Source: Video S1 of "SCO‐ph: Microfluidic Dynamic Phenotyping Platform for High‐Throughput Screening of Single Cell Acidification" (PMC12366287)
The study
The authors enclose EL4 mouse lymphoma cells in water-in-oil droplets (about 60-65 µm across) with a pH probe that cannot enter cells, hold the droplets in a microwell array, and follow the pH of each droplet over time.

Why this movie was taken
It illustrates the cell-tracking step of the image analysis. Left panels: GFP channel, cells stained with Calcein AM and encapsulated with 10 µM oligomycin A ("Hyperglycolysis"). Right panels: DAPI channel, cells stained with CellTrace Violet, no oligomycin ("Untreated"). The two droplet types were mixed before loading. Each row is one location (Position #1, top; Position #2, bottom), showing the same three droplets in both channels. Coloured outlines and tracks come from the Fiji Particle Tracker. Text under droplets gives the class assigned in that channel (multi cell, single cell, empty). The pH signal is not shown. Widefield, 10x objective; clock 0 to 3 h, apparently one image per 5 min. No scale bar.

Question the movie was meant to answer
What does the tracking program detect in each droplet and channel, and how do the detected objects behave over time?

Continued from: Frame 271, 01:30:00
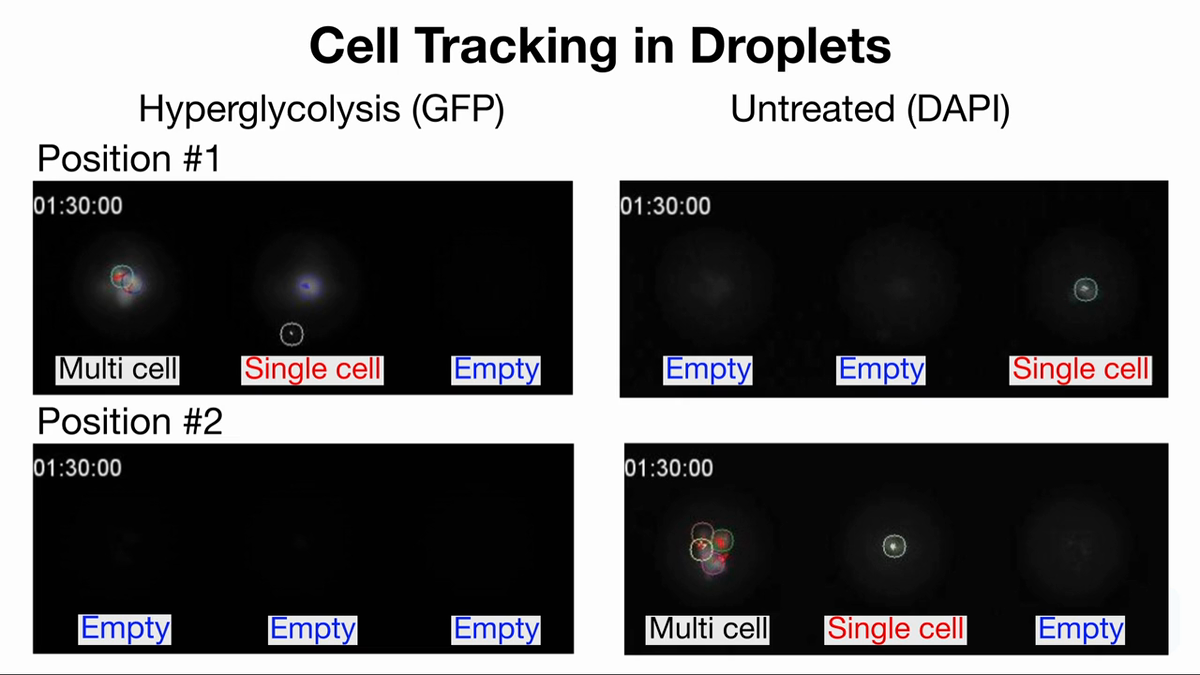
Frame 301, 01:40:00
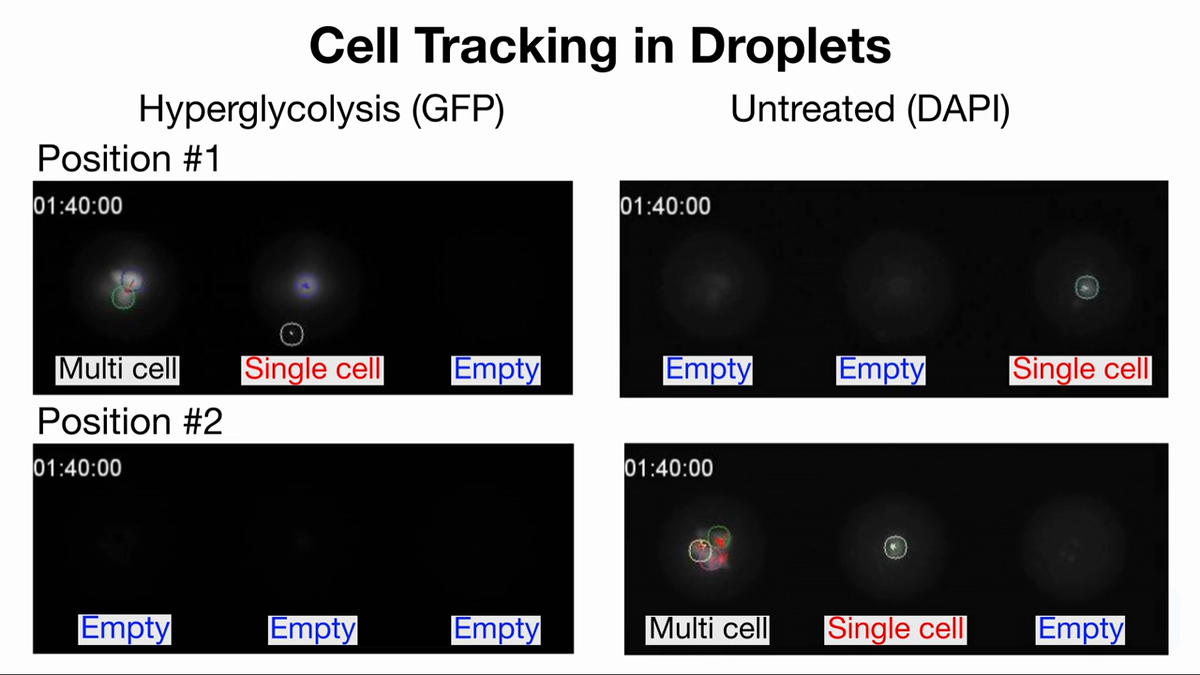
In Position #1's shared droplet, the oligomycin-treated cells hold their open triangle, and for one time point the tracker marks all of it. At 95 minutes a new outline lies on the lower calcein patch while the upper-left and right ones keep theirs. By 100 minutes the upper-left outline is lost although its calcein patch remains, with neighbouring centres roughly a cell diameter apart and the dim DAPI counterpart again lobed. This strengthens the three-cell reading, and the tracker now misses one cell. The local calcein gives no sign of lysis.

In Position #2, the fourth outline lasts to 95 minutes and is gone at 100, although weak CellTrace glow remains near its place. A dim, defocused fourth cell slipping below detection fits, as does blur from the left cell. Another weak patch lies outside the lower cell at 95 minutes, so signal beyond the outlines is not confined to one side. The other three untreated cells draw slightly closer together. Solitary cells hardly move, and classes are unchanged.

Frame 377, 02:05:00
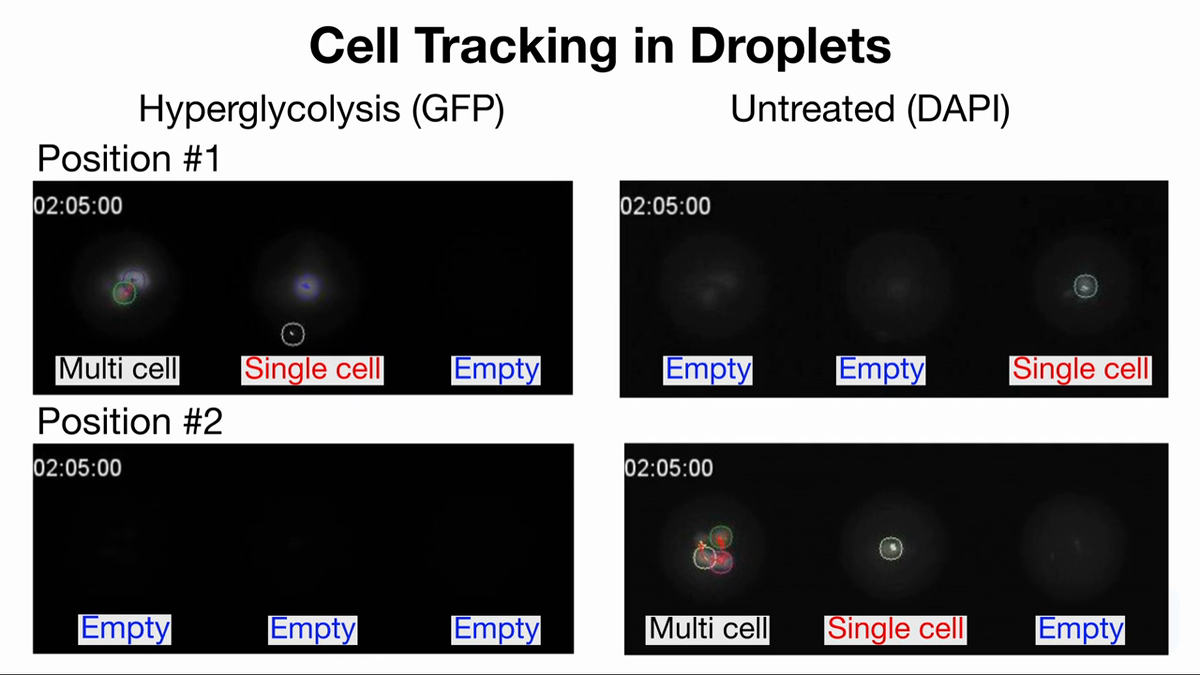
In Position #2's shared droplet, the untreated cells repack in one quick step, then hold their arrangement. Between 105 and 110 minutes the left cell drops about 5 µm beside the lower one, leaving the third above them; the lower two lie about 9-10 µm apart and the third about 14-15 µm from either. This triangle lasts to 125 minutes, so the cells have probably settled against each other near the droplet's low point; adhesion is possible but untested. CellTrace glow outside the outlines keeps changing, below right at 105 minutes, above the group at 115 and upper left at 125. A defocused fourth cell moving around the stable three could explain this, but it is never tracked here.

In Position #1, the oligomycin-treated group no longer shows its upper-left calcein patch distinctly. By 125 minutes its dim DAPI counterpart has two lobes along a diagonal, roughly matching the two outlines, so the three-cell reading is weaker, though the upper lobe is elongated and stacking could hide a cell. Calcein stays local, and solitary cells shift only a few micrometres.

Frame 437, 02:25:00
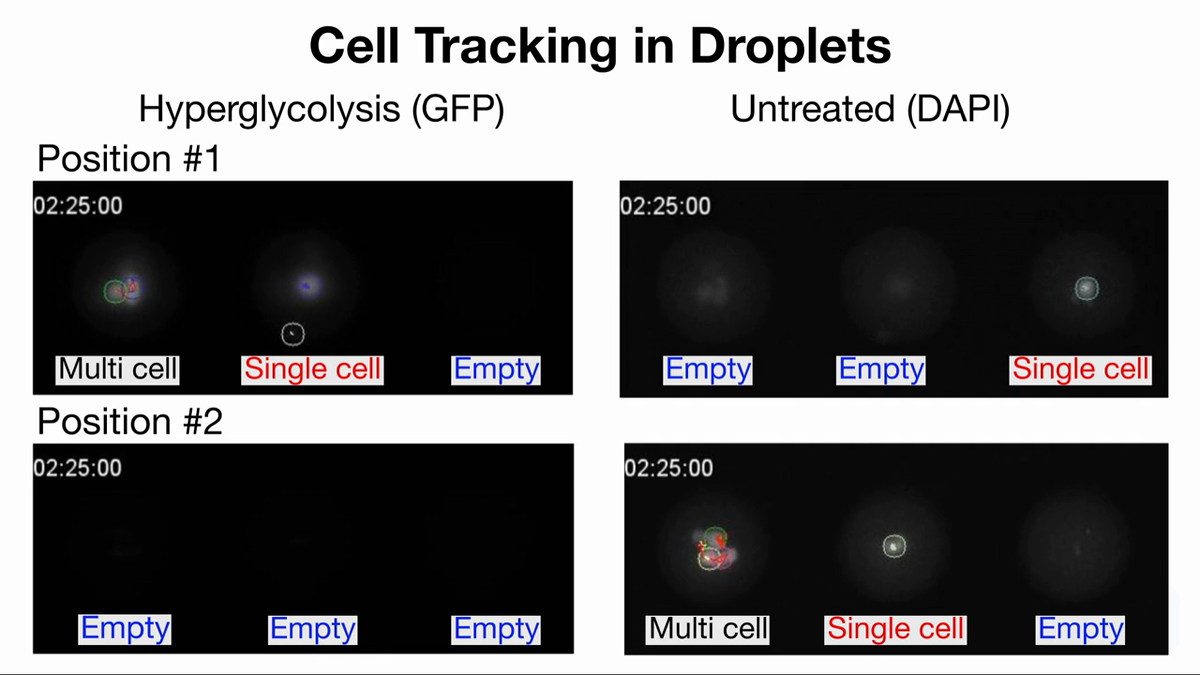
The oligomycin-treated cells in Position #1's shared droplet swing from a diagonal pair to lying side by side within five minutes, then hold for the next fifteen. The left cell moves about 5 µm outward as the calcein beside it drops, and the dim DAPI counterpart re-orients the same way. A small turn of the group, driven by flow or droplet rotation, explains this best. The right-hand calcein patch is elongated, extends past its outline and seems to carry two overlapping outlines at 130 to 135 minutes, so a third, stacked cell remains possible. Calcein stays local, with no clear sign of lysis.

In Position #2, the untreated triangle holds until 135 minutes, then tightens by about 4 µm at 140 and stays so at 145, so its settling was not final. CellTrace glow remains outside the outlines at the upper left, strengthening the case for an untracked fourth cell. More appears at the lower right by 145, just outside the third cell's outline, which is now faint; that cell may have shifted ahead of its marker. Solitary cells stay nearly in place and classes are unchanged.

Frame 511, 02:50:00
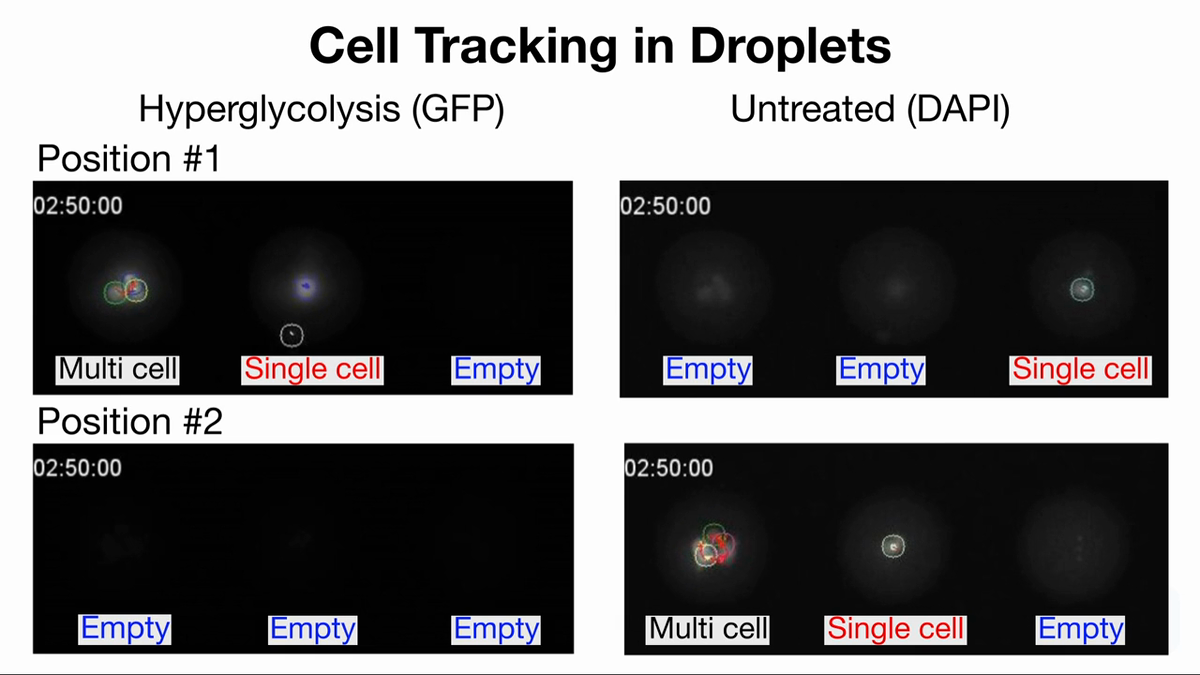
In Position #2's shared droplet, the untreated cells loosen and repack once more. The right-hand cell moves outward by 155 minutes. It then moves about 6 µm upward between 160 and 165 minutes, leaving a compact group of three outlines. The uppermost outline shifts onto the upper-left CellTrace glow at 155 minutes, then away, and is dim inside by 170. The glow I counted as a fourth cell may therefore have been the top cell, displaced from its outline; an identity swap between two cells is equally possible. Passive flow or droplet rotation still suffices, and firm adhesion looks less likely.

In Position #1, the oligomycin-treated cells stay side by side, but a calcein patch now stands out above the right-hand one from 150 minutes, and the right DAPI lobe is a slanted bar longer than one cell. That again favours a third cell, partly stacked on the right. The right-hand member gains an additional, brighter outline from 160 minutes, about 10-12 µm from the left one and overlapping the older one. The calcein pattern barely changes with it, so this is a change in detection, not a new cell arriving. Calcein remains local, solitary cells hardly move, and classes are unchanged.

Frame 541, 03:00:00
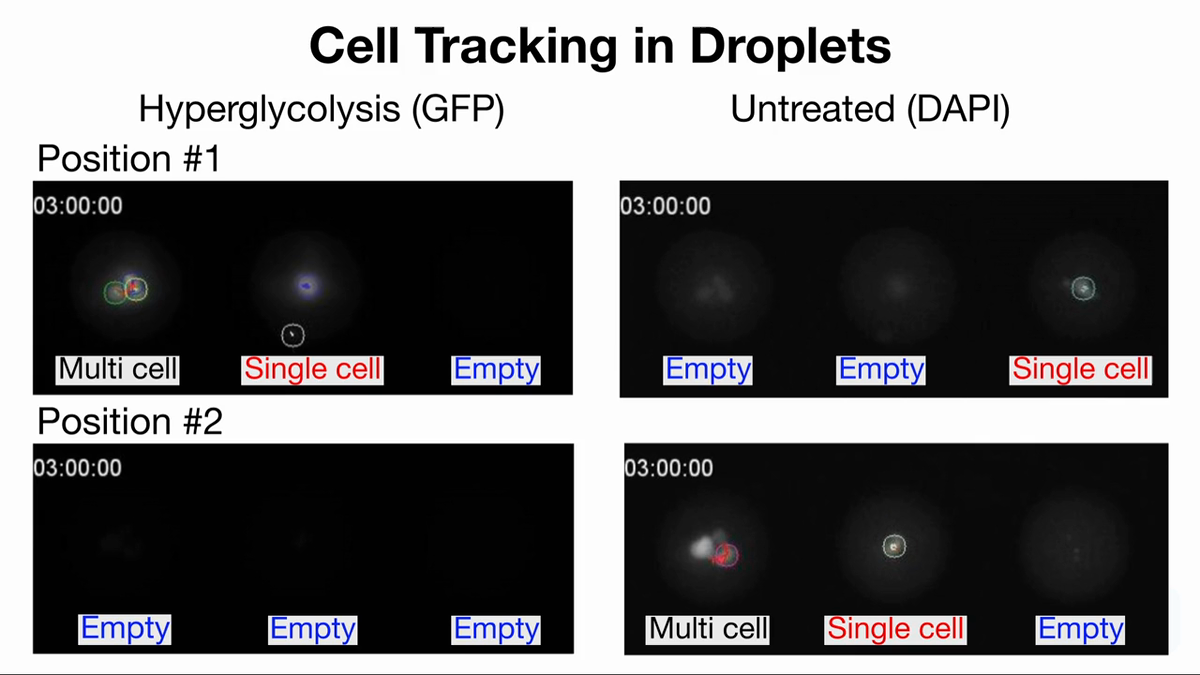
Position #2's untreated cells reopen their triangle by 175 minutes, when the right-hand cell drops about 6 µm and undoes its recent upward move; this reversal again fits passive carriage by flow or droplet rotation. By 180 minutes the left cell's CellTrace signal is broad and bright and a dimmer cell lies above it, but only the right cell keeps an outline. The cells are still there, so detection has failed, perhaps because blurred neighbours merge. The glow above fits a third cell, while a fourth is still unproven.

Position #1's oligomycin-treated group barely moves, and its calcein stays local, with no clear sign of lysis. In the neighbouring single-cell droplet, the calcein cell is outlined and tracked throughout and rests within about 2 µm of its starting place, so the "single cell" class probably rests on it. The edge outline there still coincides with the faint DAPI spot, so it probably marks a real object, a dim cell or debris. Over three hours solitary cells stay nearly in place, whereas grouped cells reshuffle, so outline counts give only a rough cell number.

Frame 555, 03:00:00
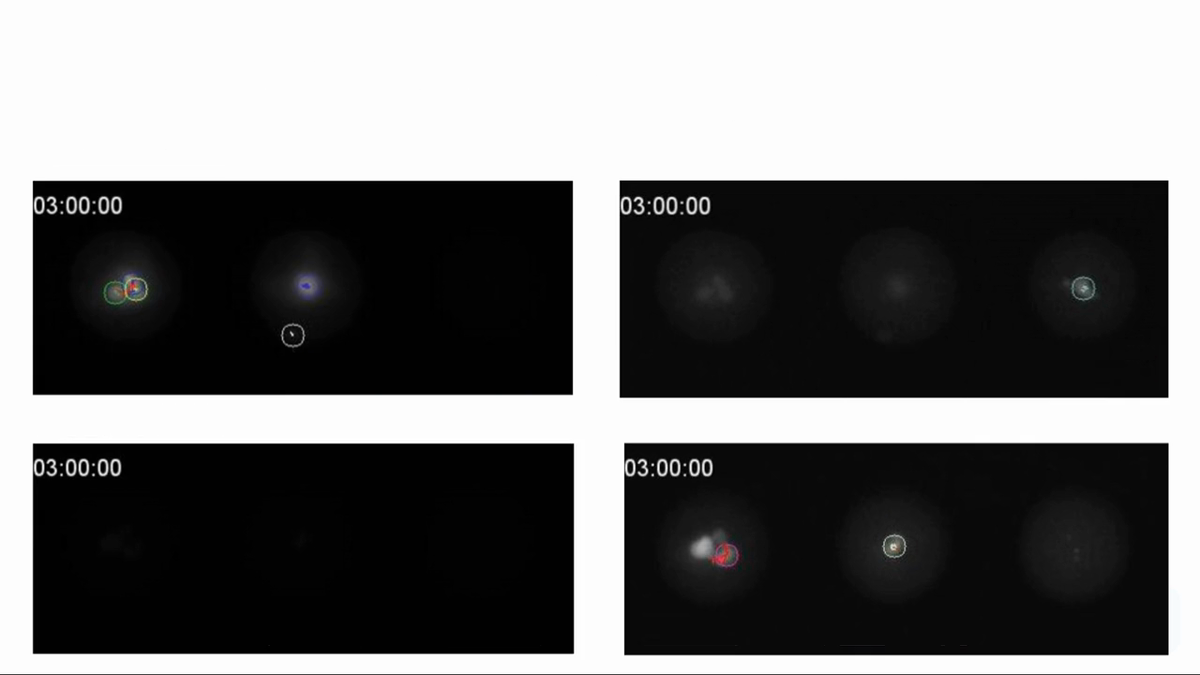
The cells do nothing new here. The clock stays at 03:00:00 and every calcein and CellTrace signal keeps its place; only the titles and class labels disappear. This is the same time point shown again, so it says nothing more about movement, viability or metabolism, and the loss of labels does not mean any droplet was reclassified.

The repeated view shows how little the solitary oligomycin-treated cell in Position #1 has travelled: its track is compact and lies within its own outline, which fits a cell resting near the droplet's low point. The tiny mark inside the edge outline of that droplet is probably likewise a track rather than calcein, so the faint DAPI spot there remains the main evidence for a real object, a dim cell or debris.

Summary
Each droplet encloses lymphoma cells in a tiny volume that holds their acid. Oligomycin should push treated cells toward glycolysis, but this movie follows cell location, not pH. In Position #1's shared droplet, the brightest calcein-positive cell moved about 15 µm toward its neighbours by 5 minutes. The group then stayed together and reshuffled, probably opening into three cells by 1 h 30 min and lying side by side from about 2 h 10 min, with one probably stacked. In Position #2's shared droplet, the untreated CellTrace cells showed two regions from the start, one blurred, separated clearly at 30 minutes, formed a row at 50 minutes, then a triangle from 1 h, with repeated loosening and repacking. Probably at least three cells were present; a fourth is unproven. Solitary cells stayed nearly in place. Settling plus droplet flow or rotation could explain all the motion; crawling and division are not shown. Calcein-positive cells kept bright cores to 3 h, with no sign of abrupt lysis.

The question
The movie answers this partly. The tracker detects solitary cells well and holds them to within a few micrometres from 0 to 3 h. In shared droplets its outlines change in number and position as cells overlap: it misses the brightest calcein cell at 0 min, places outlines over little signal at 30 min, marks three untreated cells at 1 h 5 min and three treated ones at 1 h 35 min, and keeps one outline on the untreated group at 3 h although more cells remain. Classes nevertheless stay constant while labels are shown, so they probably use the whole series. The middle droplet of Position #1 is called single despite two outlines. Separating single from multi-cell droplets looks plausible; exact counts are unreliable, and accuracy cannot be judged without independent counts.

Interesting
First, both calcein-positive droplets gain a haze that fills them to the edge, rising three- to fourfold in displayed brightness, mostly by about 1 h 40 min, and to a similar level in both. The solitary cell does not dim meanwhile; it brightens about 1.5-fold. Slow calcein leakage or export, continued hydrolysis of leftover Calcein AM, or more out-of-focus light could explain this (moderate confidence that the haze is real, low on cause). The third droplet stays dark, but it belongs to the untreated population and never received calcein, so it cannot separate these. Cell-free droplets made from the treated suspension, focus stacks, an impermeant death dye and export inhibitors would.

Second, Position #2's droplets, dark in GFP at the start, show very faint patches where the CellTrace cells lie, clearest from about 1 h 30 min and growing to 3 h. The solitary cell's CellTrace signal does not rise in step, so simple bleed-through fits poorly. The CellTrace cell in Position #1, the nearest shown to calcein droplets, gains no clear patch, which speaks against simple transfer between neighbours. Autofluorescence or a display threshold remain possible (low confidence). Small dyes can cross between droplets in other fluorinated-oil emulsions (PMC6778136), so untreated droplets incubated without calcein droplets are the right control; if dye crosses, oligomycin crossing should be measured too.

Third, a dim object stays at the edge of Position #1's middle droplet for three hours while the cell rests centrally. It may be debris or a cell held at the oil interface (moderate confidence that it is real, low on identity). Brightfield with nuclear and death dyes would identify it, and whether interface contact harms cells.

